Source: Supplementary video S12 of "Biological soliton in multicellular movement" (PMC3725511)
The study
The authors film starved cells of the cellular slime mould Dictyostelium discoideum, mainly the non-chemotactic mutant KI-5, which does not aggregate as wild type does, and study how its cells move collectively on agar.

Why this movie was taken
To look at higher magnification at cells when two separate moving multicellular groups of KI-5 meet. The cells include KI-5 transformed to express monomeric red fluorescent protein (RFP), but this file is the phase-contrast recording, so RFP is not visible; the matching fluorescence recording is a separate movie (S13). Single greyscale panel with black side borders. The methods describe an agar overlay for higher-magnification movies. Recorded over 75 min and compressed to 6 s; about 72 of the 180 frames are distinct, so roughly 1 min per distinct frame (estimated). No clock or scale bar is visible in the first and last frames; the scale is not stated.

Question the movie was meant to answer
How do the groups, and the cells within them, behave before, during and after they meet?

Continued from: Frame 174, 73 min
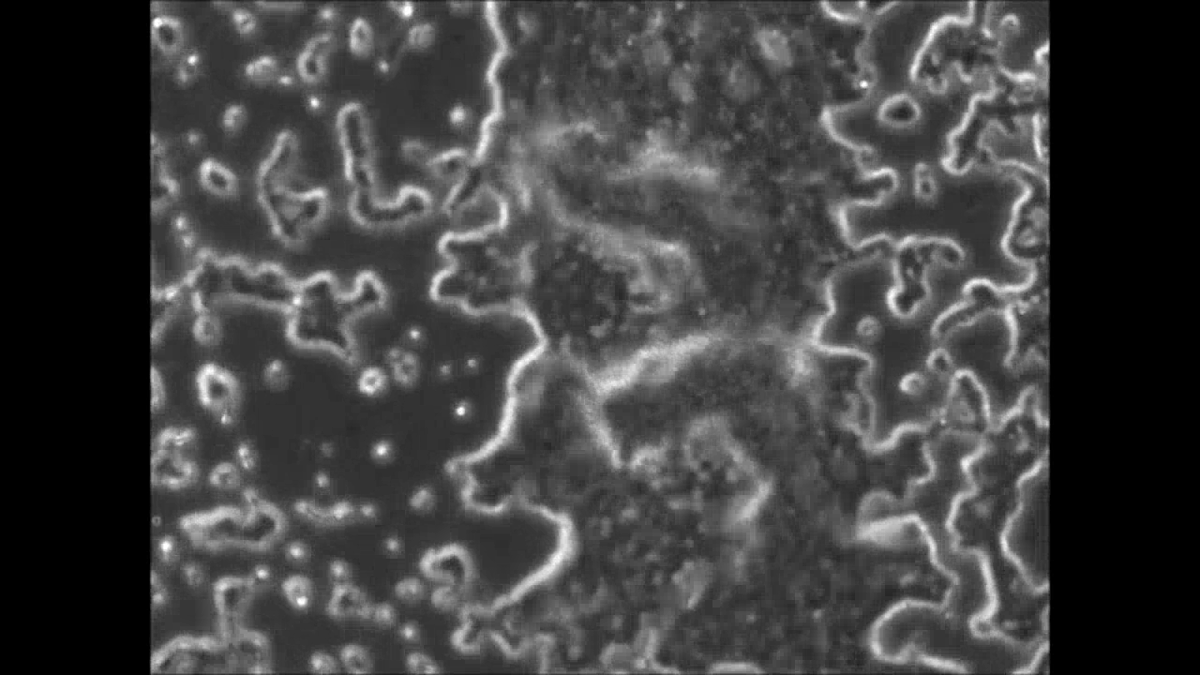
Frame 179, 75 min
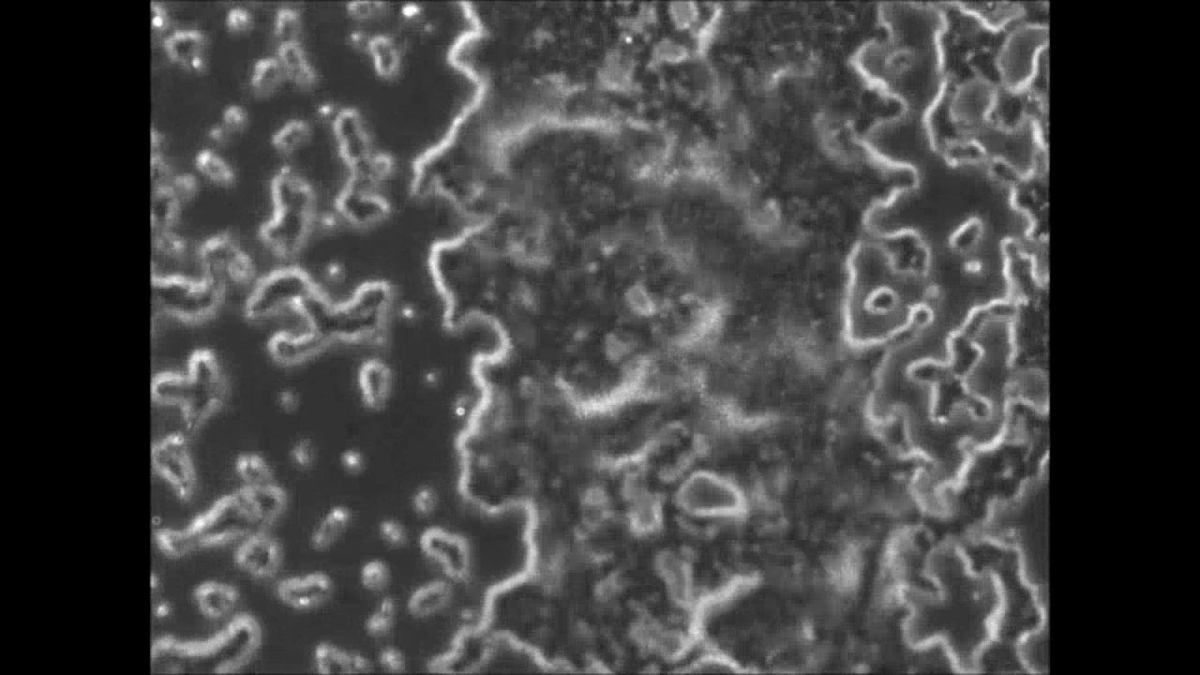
The joined KI-5 mass goes on spreading outward while its middle thins, as expected if piled cells are crawling down and away from the join. Both margins advance by a few cell widths: the left-hand sheet partly refills the haloed bay at its lower left, and the right-hand sheet reaches strands and islands ahead, probably taking them in. The oblique crest shrinks to a short arc, and a new arched heap forms near the upper left margin, so crowding still shifts from place to place. Around the lower join, cells loosen into separate clumps. A small haloed polygon and a haloed edge at the bottom may be gaps beginning to open, though the polygon could be a raised clump.

Over the whole movie, contact neither stopped the groups nor made them recoil as groups: they closed up, heaped, then spread outward on both sides. The bands have not separated. In the matching RFP recording (S13) labelled cells also leave the join on both sides. Of two bright cells followed in from the right-hand band, one continues across and leaves to the left, while the other appears to slow at the join and leave to the right again. Cells probably do not all keep to one course, so band passage need not mean that every cell passes through.

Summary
Starved KI-5 cells do not gather at a common centre here. They crawl while touching neighbours, so groups form, part and re-form. From 0 to about 19 min, files and clumps traded connections in place. By 24 min a dense multicellular group was travelling in from the left, and by 31 min another came from the right. Each became a band with a front that took in cells ahead and a rear that left mostly bare agar and stragglers (36–46 min). Both advanced steadily, by roughly one cell width a minute, up to contact, so crawling, probably coordinated by contact, could account for it. Cells lying between the bands made first contact at about 50 min, and the fronts had met along most of their length by 53 min. The rears kept moving in, and the joined mass narrowed and heaped into one long raised pile with two bright sides and a dark, cell-filled centre (59–65 min). From 67 min it spread outward on both sides, and the pile dispersed by 73 min. At 75 min the mass was wide, flatter and thinning in places, but still connected.

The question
The movie answers this partly. Group behaviour is clear: before meeting, both bands advance and collect cells (31–46 min); on meeting, they neither recoil nor visibly stall, but overlap and pile up (50–65 min); afterwards, the mass spreads out on both sides (67–75 min). This recording ends before any separation. The study's longer, wider view of another KI-5 collision (S4) supplies it: two ridges approach, fuse for roughly 25 min, then two ridges re-emerge and move steadily apart. Other work likewise reports that colliding KI bands appear to pass through each other and keep their shapes (PMC7213982). I therefore favour passage of the bands as moving patterns.

What individual cells do is less certain. In the matching RFP recording (S13), labelled cells from both sides converge on the join, and labelled cells then leave both ways. With images a minute apart in a crowded pile, few can be followed. One bright cell from the right-hand band continues across to the left; a bright neighbour appears to turn back to the right. Probably some cells cross and others reverse, but two cells cannot give the proportions.

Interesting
First, bands absorb files ahead and shed islands behind, so a band may outlast its membership. Other work infers such turnover because KI bands travel faster than their cells (PMC7213982). In S13, however, the labelled pattern inside the left-hand band shifts at the same pace as the band between images, so replacement is probably slow compared with a minute. Tracking cells labelled only ahead of the band would measure residence time.

Second, the join became one pile with bright sides and a dark centre for roughly ten minutes. Labelled cells were at least about as dense in the centre as in the sides, so two separate ridges with an empty groove between them are unlikely. Whether the two bands are stacked, mixed or side by side inside it is unknown. Confocal imaging in depth with a different label in each band would tell, and varying the agar overlay would test whether confinement shapes the pile.

Third, the scattered network did not stream toward either band before being reached, suggesting recruitment by contact rather than long-range attraction. In S13, labelled cells ahead of each band showed no average drift toward it, even close to the front. Those ahead of the left-hand band drifted, if anything, in its direction of travel. Comparing mutants lacking TgrB1 or other adhesion proteins would test which contacts matter.

